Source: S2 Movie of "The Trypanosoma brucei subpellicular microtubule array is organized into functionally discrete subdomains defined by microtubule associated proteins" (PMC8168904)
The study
The authors study proteins associated with the layer of microtubules under the plasma membrane that shapes this parasite. Two of them, PAVE1 and PAVE2, were made together in E. coli and purified as the "PAVE complex", with PAVE1 fused to the fluorescent protein mNeonGreen.

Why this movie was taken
It is a cell-free assay with purified components. 5 nM PAVE complex was mixed in solution for 10 min with Taxol-stabilised bovine brain microtubules labelled with Cy5. The mixture was passed into a PEG-coated glass flow cell, where a rigor-like kinesin holds microtubules to the surface. Unbound protein was washed out and imaging began at once by TIRF microscopy, which shows only what is close to the glass. One panel, two channels: by appearance, magenta is Cy5 microtubules and green is mNeonGreen PAVE complex (the caption does not state the colours). One image every 10 s for 20 min, played at 10 frames per s. No clock or scale bar is visible in the frames supplied.

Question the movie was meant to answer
After unbound protein is removed, what happens over time to the amount and position of PAVE complex signal along the microtubules?

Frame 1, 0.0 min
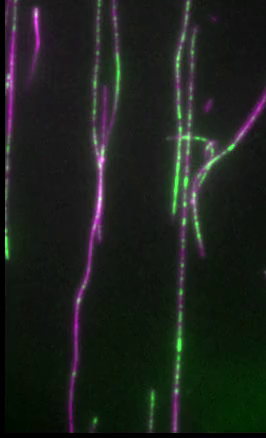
In the trypanosome, a corset of microtubules crosslinked to each other and to the plasma membrane holds the cell's tapered shape, and earlier work on PAVE1 showed that it is needed to maintain the array at the posterior end. Here the PAVE complex is tested without the cell: Taxol prevents the brain microtubules from growing or shrinking, rigor-like kinesin pins them without walking, and no other trypanosome proteins are present. With unbound complex washed away, new binding from solution should be minimal. The movie can therefore ask whether bound complex stays put, slides along the lattice or falls off, although bleaching could mimic loss.

At the start, PAVE complex is already bound to the lattice, but unevenly. Many microtubules carry rows of separate puncta interspersed with longer, brighter stretches, one of which runs up to a microtubule end near the centre. By contrast, the long microtubule in the close-up is almost bare, with only a few isolated puncta. The patches probably reflect clustering, perhaps cooperative binding or a preference for certain lattice regions; small aggregates are also possible. Where microtubules overlap, they may be bundled by the complex or simply have landed together. A single frame cannot show whether any patch is stable.

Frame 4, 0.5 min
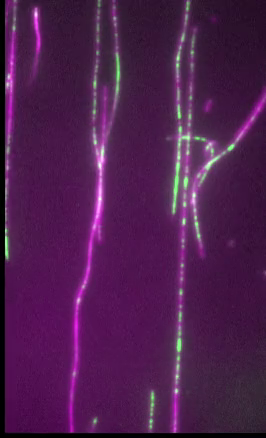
The PAVE complex holds its place on the lattice through the first 30 s. The few isolated puncta on the nearly bare microtubule keep the same positions and spacing in every image, and so do the rows of puncta and the longer patches on its neighbours, including the patch that runs up to a microtubule end. No patch visibly spreads, merges or fills an adjoining gap. In other assays, many microtubule-binding proteins diffuse along the lattice within seconds, so this stillness suggests that most of the complex is tightly held, probably through several contacts per cluster. Steps below the optical resolution, or exchange within a patch, would not show.

Loss is not evident either: PAVE signal at most puncta is slightly higher than at the start, by about 8%, but 30 s is too short to rule out slow dissociation. The Cy5 background rises steeply where there are no microtubules, while the extra Cy5 on firmly held lattice barely changes, so the rise probably comes from labelled tubulin out of focus above the glass. It overlays the puncta and makes them look paler without any unbinding.

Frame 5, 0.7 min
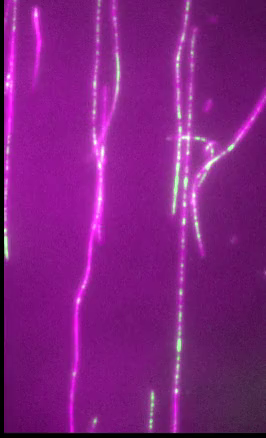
The PAVE complex remains where it first bound, and no loss or redistribution is evident over these 10 to 20 s. Where microtubules converge into the fork, the complex keeps its row of puncta on one arm and its long patch along the bend of the other, with the same gaps and patch edges. The short microtubule lying between those arms remains nearly bare. Complex is therefore not visibly passing to nearby empty lattice, as might be expected if it unbound and rebound quickly. That fits slow dissociation, although single molecules could exchange unseen, and the wash leaves little free complex to rebind.

The puncta look paler only because the Cy5 haze has risen again, including over bare glass; their own mNeonGreen signal has not fallen, so this is not unbinding. The short upper-left microtubule carries a PAVE spot at its held end and at most a faint blur along its tail. That tail fades toward its free end, probably because it lifts away from the glass beyond the reach of TIRF rather than depolymerising, so any complex on it would be under-reported.

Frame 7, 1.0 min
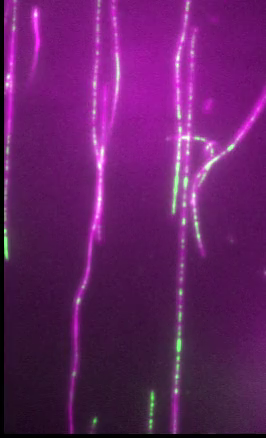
The PAVE complex stays bound in the same places through the first minute. On the sparsely decorated microtubule, the puncta keep their positions and spacing, and the denser rows and long patches keep their gaps and edges. As the Cy5 haze falls over both the lower microtubules and the bare glass, the puncta there stand out again, although their mNeonGreen signal is no higher than 20 s ago. This supports the earlier reading that their paleness was not unbinding, and means their clearer appearance now is not new binding.

The microtubules are not pinned along their whole length. The short upper-left microtubule's faint tail swings sideways between images, strengthening the idea of a loose end moving thermally near the edge of TIRF reach. At the fork, the lower part of the bent arm straightens and fades before the junction, probably because it too is loosely held. Its long patch stays in place, but this poorly decorated stretch does not look firmly zipped to its neighbour, so some overlap is probably chance contact rather than PAVE bundling.

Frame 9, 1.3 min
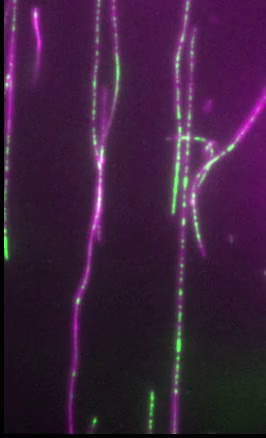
The PAVE complex still shows no loss or spreading at 1.3 min, even where the microtubule beneath it moves. At the fork, the lower part of the bent arm, which had straightened and faded, bows back and can again be followed almost to the junction. Its long patch keeps the same extent, and the poorly decorated stretch below it gains no obvious puncta. The return suggests that this segment was bending thermally in and out of TIRF reach, rather than breaking or depolymerising. The short upper-left microtubule's loose tail also shifts sideways again. Bending of this kind evidently does not shake the complex off or make it slide, as expected if each patch is anchored to the lattice rather than to the glass.

The puncta stand out mainly because the Cy5 haze has dropped, but their mNeonGreen signal is also about 17% above its starting level. Nearly all puncta rise together while positions and gaps stay the same, which fits settling focus or illumination better than local binding, although rebinding of leftover complex cannot be excluded. Slow dissociation remains untested over so short a time.

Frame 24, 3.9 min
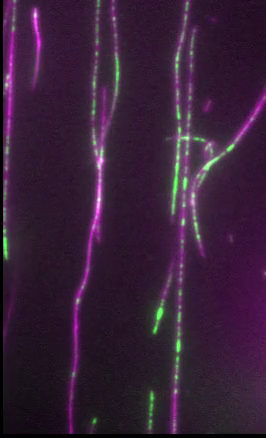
A microtubule already carrying PAVE complex settles onto the glass beside the densely decorated long one. Its tip first appears faintly at 2.2 min. By 2.7 min the distal stretch is bright, with a large cluster and more complex out to the end, and by 3.0 min the segment behind it swings toward the long microtubule and comes into view. Taxol-stabilised tubulin could not grow this fast, so kinesin probably caught a loose microtubule, end first. It may have drifted in or been tethered out of TIRF reach. Its signal is therefore delivered with its lattice and is not new binding from solution.

Once down, the newcomer keeps its cluster and terminal stretch through 3.9 min. It stays splayed from its neighbour, whose puncta keep their spacing, so neither zippering nor transfer of complex is evident. Elsewhere the patches also hold position. PAVE signal rises to a plateau by about 2 min, then falls by nearly a fifth between two successive images at 3.5 min, by similar amounts on microtubules across the whole field. Unbinding would be gradual and would differ between patches, so this is an imaging change, and slow loss remains unresolved.

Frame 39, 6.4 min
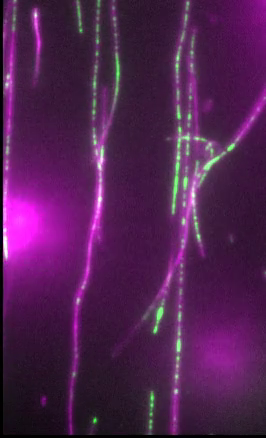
The PAVE complex still stays where it bound through 6.4 min, even as more microtubules settle from solution. A short one, already decorated, arrives near the two arms of the fork at 4.4 min and lies still from 4.7 min; a long faint one shows in a single image at 4.5 min and is not caught. A longer, sparsely decorated one shows only its tip from 5.0 min, then by 6.4 min lies across the densely decorated microtubule and beside the splayed newcomer. It was probably caught near that end first and pulled down along its length by kinesin. It brings a weak PAVE stretch behind the caught end, and a short streak appears beside the right-hand fork as it lands. Beyond the crossing it probably continues as the faint, loose length that now lies beside a decorated neighbour.

Despite these contacts, the long arrival gains no obvious row of puncta, its neighbours keep theirs, and it crosses at an angle rather than zippering up. Complex therefore does not visibly transfer between lattices within tens of seconds, and the terminal patches keep their extent.

The Cy5 haze now resolves into discrete blurred bodies, probably labelled microtubule clumps drifting above the glass, which whiten the patch they overlie.

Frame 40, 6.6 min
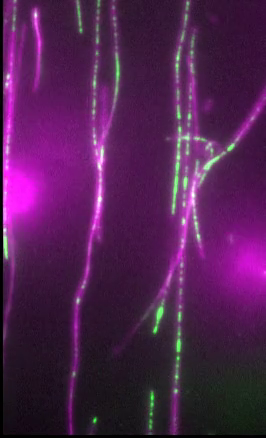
The PAVE complex keeps its positions over these roughly 10 to 20 s. The splayed microtubule retains its large cluster and terminal patch, and the long microtubule beside it keeps its spacing of puncta. The sparsely decorated arrival gains no obvious puncta where it meets them, and only its faint far end shifts, probably because it is still loosely held.

Beside the decorated microtubule at the left edge, two faint, apparently bare Cy5 segments come into view, one above and one below. They are probably parts of one or more microtubules settling, or already tethered and swinging into TIRF reach. No PAVE row appears on them, which adds to the evidence against rapid transfer, though contact has been brief.

The blurred Cy5 bodies drift on. With the left one displaced, the PAVE patch it whitened looks purer again without changing extent, supporting overlap rather than loss and rebinding.

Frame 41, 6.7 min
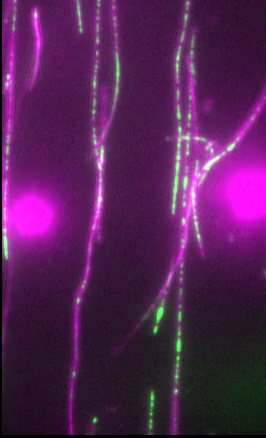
The PAVE complex stays in place over this 10 s step. Around the crossing of the sparsely decorated arrival and the densely decorated long microtubule, the puncta keep their order and spacing, and the arrival still gains no row of its own. The terminal patches and the large cluster on the splayed microtubule are also unchanged. This adds little time, but it again fits slow exchange and no visible sliding.

What moves is loosely held tubulin. Beside the decorated microtubule at the left edge, the upper faint segment is no longer visible and the lower one has weakened. That makes settling, suggested in the last note, less likely than tethered lattice swinging through TIRF reach. The nearby short microtubule's free tail has also swung sideways again.

A blurred Cy5 body now lies beside the fork of decorated microtubules at the right, and the patch there looks whiter without changing extent. That is added Cy5 haze, not PAVE loss.

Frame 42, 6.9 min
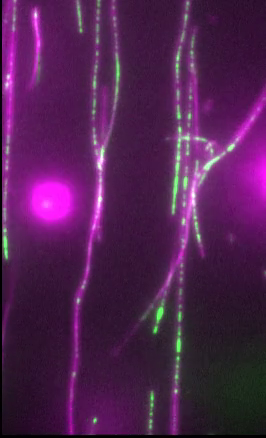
The PAVE complex on the pinned microtubules keeps its positions over this step. The left-edge microtubule regains clear contrast in its row of puncta and terminal patch once the Cy5 body moves off it, with the same gaps and patch end, so the earlier whitening was overlap. That body now looks sharper-edged and contains a small paler spot, perhaps PAVE complex carried in a tubulin clump, though a saturated Cy5 signal makes this uncertain.

The clearest PAVE change is on the free tail of the short microtubule at upper left, where a weak streak sharpens. The tail has shown a blurred mNeonGreen trace in earlier images as well, and the streak has the tail's length, so it is probably complex already bound there that shows more clearly when the tail bends toward the glass. It lies slightly to one side of the Cy5 tail, which has swung again; the tail probably moved between the two channel exposures. Fresh binding is less likely. The faint segment below the left-edge microtubule has also tilted, as expected of tethered lattice.

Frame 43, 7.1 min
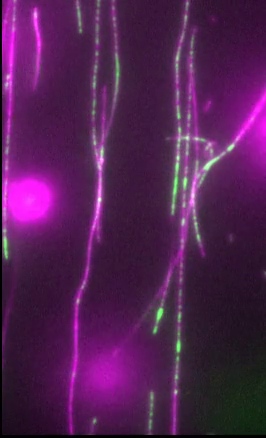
The PAVE complex on the pinned microtubules keeps its order of puncta and patch ends over this step. At the fork, the short microtubule between the arms comes into clearer view down toward the junction, probably by settling closer to the glass. It still carries no row of puncta despite lying beside decorated lattice for about seven minutes, which strengthens the case against rapid transfer. Nearly all puncta dim together by about a fifth in this one 10 s step, to the same extent across the field, so an imaging change is far likelier than sudden release. Slow loss or bleaching could still lie beneath it.

The PAVE streak on the short upper-left microtubule's tail blurs and weakens again but does not vanish: a faint mNeonGreen trace still follows the tail. That favours bound complex moving in and out of TIRF reach over a passing decorated fragment.

The Cy5 body has drifted against the left-edge microtubule, whitening its puncta by overlap, and another blurred one has appeared near the long arrival's faint end.

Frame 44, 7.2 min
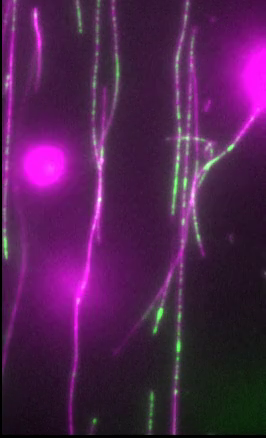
The PAVE complex stays where it bound, while a nearly bare microtubule bends down beside the decorated one at the left edge. Its Cy5 signal can now be followed as a single faint, bowed line, from alongside the row of puncta to well below the terminal patch. The upper and lower segments seen at 6.6 min were therefore probably parts of this one loosely tethered microtubule, with the stretch between them out of TIRF reach. It carries no row of puncta, and the patch beside it keeps its extent, so proximity again brings no visible transfer.

The long arrival's faint end also shows more clearly now that a blurred Cy5 body has drifted off it. The weak PAVE stretch behind that end lies where it did when the microtubule landed, so it was probably delivered with the lattice rather than picked up since. The drifting body now whitens the few puncta at the bend of the sparsely decorated microtubule, which is overlap rather than loss.

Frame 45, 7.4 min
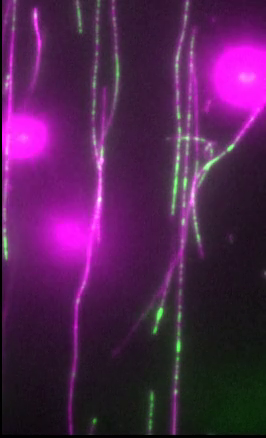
The PAVE complex again holds its positions: the left-edge microtubule keeps its terminal patch, and the puncta around the fork and on the splayed microtubule keep their spacing. The bowed, nearly bare microtubule that lay beside the left-edge one has almost vanished, leaving at most a trace near the edge. A Taxol-stabilised lattice is unlikely to depolymerise within about 10 s, so it has probably swung back out of TIRF reach. It took no visible complex from its neighbour and left no gap in the patch.

The Cy5 bodies drift on. One now overlaps the left-edge microtubule and whitens its puncta, while another has moved off the bend of the sparsely decorated microtubule, where the puncta reappear in place. The body at upper right, now more fully in view, also has a pale core. Finding this in two bodies makes PAVE complex trapped in tubulin clumps somewhat more plausible, but bleed-through from saturated Cy5 could look the same.

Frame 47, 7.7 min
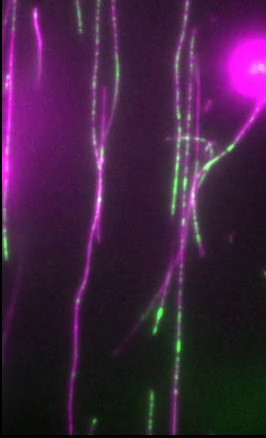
The PAVE complex stays in place over these 20 s. Once the blurred Cy5 body beside the sparsely decorated microtubule dims and drifts off, probably rising from the glass, the bright spot below the junction and the punctum at the bend lie where they did before. The left-edge terminal patch also keeps its extent.

The loosely held microtubule below that patch has swung back into TIRF reach as a faint, tilted line, which supports thermal bending rather than depolymerisation. It still carries no visible row of puncta. The short upper-left microtubule's free tail has straightened too, with only a blurred trace of PAVE signal along it.

On the long arrival, the weak PAVE stretch behind its faint end persists in the same place, as expected of sparse complex bound to that lattice since it landed. The pale core of the upper-right Cy5 body travels with it, so it belongs to the body, but saturated Cy5 still obscures whether it is PAVE.

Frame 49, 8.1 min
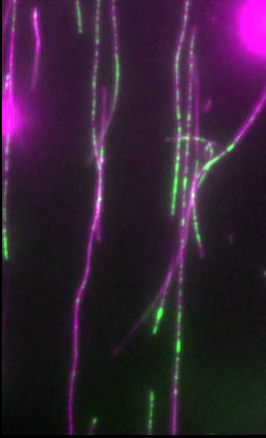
The PAVE complex holds its positions through 8.1 min. As one Cy5 body leaves the lower part of the left-edge microtubule, its row of puncta reappears above an unchanged terminal patch, again pointing to overlap rather than loss. The upper-right body drifts away too, yet the microtubule that seemed to run into it keeps its path and its bright PAVE cluster, so the two were probably only overlapping. The exposed stretch is sparsely decorated, and complex has not visibly spread into it from the cluster.

Loose lattice keeps moving: the tilted segment below the left-edge patch leaves TIRF reach, and the short upper-left tail swings. A faint stub also shows beside the fork junction, probably a microtubule end lying across it, though one image cannot identify it.

The diffuse mNeonGreen haze at lower right stays essentially constant, so it is probably stray light or a fixed background rather than complex being released into solution.

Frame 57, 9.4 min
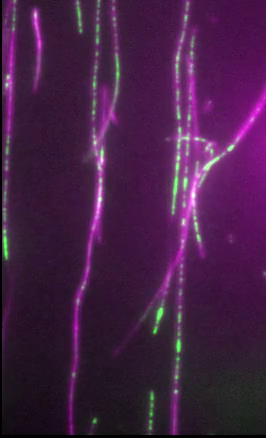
The PAVE complex keeps its positions through 9.4 min. Once the Cy5 body leaves the left-edge microtubule, the puncta it whitened are still in place above an unchanged terminal patch. Nearly all fixed puncta are also about a fifth brighter than just after the sudden dimming at 7.1 min. With little complex left to bind, a recovery this general supports an imaging cause for that dip.

The long arrival's loose upper stretch, beyond its crossing, swings against its densely decorated neighbour by 8.2 min and mostly stays close. Even with about a minute of near contact, it gains no clear row of puncta, further evidence against rapid transfer. The contact could be weak PAVE crosslinking or simply thermal bending toward the glass.

At the left fork, a short, nearly bare microtubule appears faintly beside the long-patch arm at 9.2 min and by 9.4 min lies across it, either newly arrived or swinging into TIRF reach. At the same time the arm's own lower end bows across the junction and projects beyond it, matching the stub seen at 8.1 min; that stub was therefore probably the arm's loose end. The crossed arms keep their puncta and patch. Cy5 haze rising at the right edge limits any judgement of slow dimming there.

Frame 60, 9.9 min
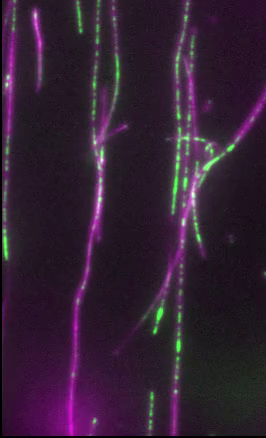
The PAVE complex stays put through 9.9 min while loosely held microtubules pivot around it. At the right, the long arrival's free upper end lies along its densely decorated neighbour at first, then crosses over it by 9.9 min, its tip angled into the gap between two decorated lattices. It still carries no clear row of puncta, and its neighbour's puncta keep their spacing. Such easy crossing argues against stable PAVE crosslinking there and favours chance thermal contact, although weak, transient links remain possible.

At the left fork, the short, nearly bare microtubule that lay across the long-patch arm swings round its outer tip. That tip stays at one spot from 9.6 to 9.9 min while the other end sweeps between the arm and the junction, so the microtubule is probably held by a kinesin at its tip. Whether it arrived recently remains unclear.

As the Cy5 haze clears at the right, the large patch and neighbouring puncta reappear with the same extent, with no obvious loss beneath it.

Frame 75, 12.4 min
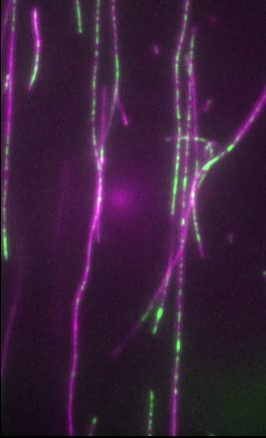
Most PAVE complex still holds its place through 12.4 min: the puncta on the sparsely decorated microtubule keep their spacing, including those at its bend, which reappear after a bright Cy5 body passes over them. Nearly all puncta dim together by about an eighth in one image at 11.4 min, again an imaging change rather than release.

The main change is on the short upper-left microtubule. Its free tail shows only weak, blurred PAVE signal at 10.4 min, carries a bright stretch by 10.8 min, and keeps it while staying curved in one position. Kinesin has probably caught the tail and brought already bound complex within TIRF reach, as the briefer streak at 6.9 min suggested; some fresh binding remains possible. Likewise, a punctum near the long arrival's loose upper tip shows when that tip crosses its neighbour, at 11.3 to 11.6 and 12.3 min, and is lost when it swings away. The arrival's weak stretch behind its other end also sharpens at times, in place.

The short, nearly bare microtubule by the left fork pivots widely, lying at times against the long-patch arm and at times clear of it, but its outer tip stays fixed. It gains no obvious PAVE from these contacts.

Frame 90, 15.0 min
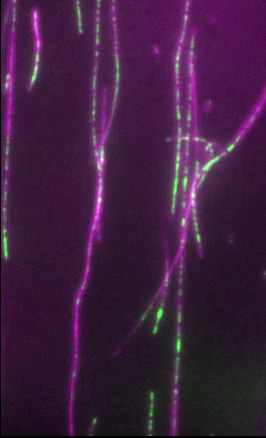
The PAVE complex keeps its pattern through 15.0 min, while a weakly held microtubule beside it is probably lost. The short, nearly bare microtubule by the left fork swings about its outer tip, lying toward the long-patch arm at 12.4 and 13.3 min and pointing the opposite way at 12.8 and 13.8 min, as expected of one flexible kinesin attachment. It is missing at 14.3 min, returns at 14.5 min with that tip shifted toward the arm, shows only faintly and farther off at 14.6 min, and is gone through 15.0 min. It has probably come off its anchor, touched the glass again and drifted away, though it could have swung beyond TIRF reach. The arm keeps its patch, so these contacts formed no lasting visible crosslink.

The short upper-left microtubule's tail keeps its PAVE signal and curved position, which favours a stable catch over a passing fragment. The punctum near the long arrival's loose tip shows again as it crosses at 12.9 min. Two faint, loose microtubules, one at the lower left edge and one left of the fork, also fade from view. Puncta order and patch ends persist, so dissociation is slow for most of the visible complex, but changing haze and possible bleaching still prevent judging gradual loss by eye.

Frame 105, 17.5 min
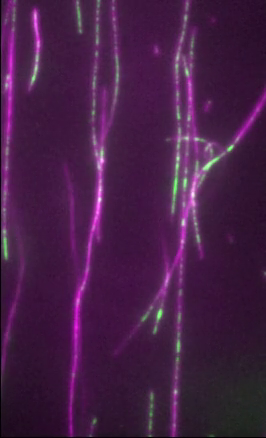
The PAVE complex keeps its pattern through 17.5 min while loose microtubules bend and touch around it. The faint microtubule at the lower left edge returns from about 16.0 min and the one left of the fork from about 16.6 min, the second showing its upper end first. They were probably beyond TIRF reach rather than lost.

The splayed microtubule's upper segment lies against the long arrival at 16.6 and 17.1 min, then stands off again by 17.5 min. Contact therefore does not mature into a stable crosslink, and the large cluster stays put.

At the right, the long arrival's free upper end crosses its neighbour again from about 16.1 min. From about 17.0 min its tip stays in the gap beyond and carries a bright punctum. A punctum showed in the same part of this tip during crossings at 11.3 to 12.9 min, so it is probably complex bound there all along and now held close to the glass, rather than taken from the neighbour. Nearly all puncta dim together by a little over a tenth in one image at 17.0 min. So general a step is an imaging change; bleaching or slow loss may underlie it.

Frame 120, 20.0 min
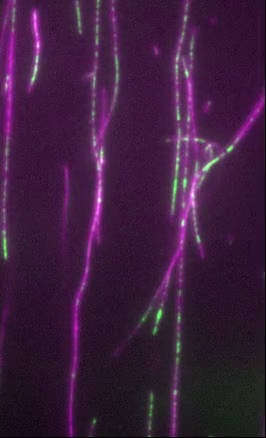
The PAVE complex ends the 20 min largely where it began. About four in five of the puncta resolved near 1.5 min still have a spot within half a spot width, far above chance, rows show no net shift, the left-edge and central terminal patches keep their ends, and nothing visibly spreads into bare lattice. Signal at fixed puncta is roughly a fifth below its level at 0.0 min and about 40% below its 3 min level. Much of that came in sudden steps shared by the whole field and little is lost in these last 2.5 min, so most visible complex is probably immobile and slow to dissociate, although exchange and modest loss masked by bleaching cannot be excluded. In the cell, such persistence would suit a protein maintaining a long-lived array, but that is an inference from Taxol-stabilised brain tubulin.

At the right, the long arrival's crossed tip holds its position and PAVE signal throughout. Kinesin may have caught it, or the complex may be linking it to its neighbour; this movie cannot separate them. Elsewhere, the faint microtubule left of the fork keeps its upper end fixed while its lower part swings, and shows PAVE signal along its upper part when it comes close at 17.6 min. The splayed microtubule's upper segment fades or lies against the long arrival, as expected of loosely held lattice.

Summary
In trypanosomes, proteins bound to long-lived microtubules help maintain a shape-giving array. Here, purified PAVE complex sits on Taxol-stabilised brain microtubules, with little free complex left. At 0.0 min the complex occupies separate puncta and longer patches, some at microtubule ends, leaving other lattice nearly bare. Through 20.0 min most puncta keep their order and most patches their boundaries, even where the lattice bends. Much of the visible change is therefore microtubule movement.

Kinesin captures further microtubules: one carrying a large cluster settles by 2.7–3.0 min, a short decorated one at 4.4 min, and a long, sparsely decorated one by 6.4 min, whose upper end stays loose. Loosely held segments swing in and out of TIRF reach, and a short, nearly bare one disappears by 15.0 min after its tether point shifts. Drifting Cy5 bodies temporarily mask puncta, which reappear in place. PAVE signal becomes bright on a short microtubule's tail by 10.8 min, and on the long arrival's crossed tip from about 17.0 min. Both showed weaker or briefer signal earlier, so bound complex probably came close to the glass.

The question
The movie answers partly. Position is clear: most visible complex stays where it bound, without sliding, patch spreading or filling of bare lattice. About four in five early puncta still have a spot within half a spot width at the end (chance, under a third), and rows show no net shift. Compare 0.0, 3.9, 9.4 and 20.0 min, especially the left-edge terminal patch, the fork and the sparsely decorated microtubule.

Amount is less clear. Signal at fixed puncta rises about a fifth in the first 2 min, then ends roughly a fifth below its starting level and 40% below its level at 3 min. Most of the fall comes in sudden steps at 3.5, 7.1, 11.4 and 17.0 min, each shared by nearly all puncta and partly recovered after the first three, so these are imaging changes, not release. Comparing images just after the steps at 3.5 and 17.0 min, about a quarter is lost. In the paper's S1 movie, which follows binding, puncta also fade by about a quarter over the last 10 min, so bleaching is a plausible cause; slow dissociation cannot be separated from it. Local gains accompany landing or moving lattice, so they do not establish fresh binding. Exchange within patches would also be invisible.

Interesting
1. Several long patches finish at or near one microtubule end. This could mean polarity-dependent loading, a preferred lattice state, or cooperative growth from an end. The pattern is clear, the preference uncertain. Polarity-marked microtubules and imaging during loading would test it.

2. Bare lattice stays largely bare beside decorated lattice, although the PAVE complex binds nearby. Cooperative clustering, as in tau envelopes (PMC13128492), or lattice differences such as defects could explain this; slow release would preserve the pattern. I am fairly sure of persistence, unsure of cause. Titrating concentration, counting molecules per patch, and comparing GDP, GMPCPP and trypanosome tubulin would help.

3. Decorated microtubules touch or cross without reliably zippering: one upper segment contacts its neighbour at 16.6 and 17.1 min, then stands off by 17.5 min, yet the long arrival's crossed tip stays put from about 17.0 to 20.0 min. Crosslinking may be weak or need other proteins, though kinesin tethering confounds this. I am moderately confident. Bundling assays in solution, with and without PAVE complex, would test it.

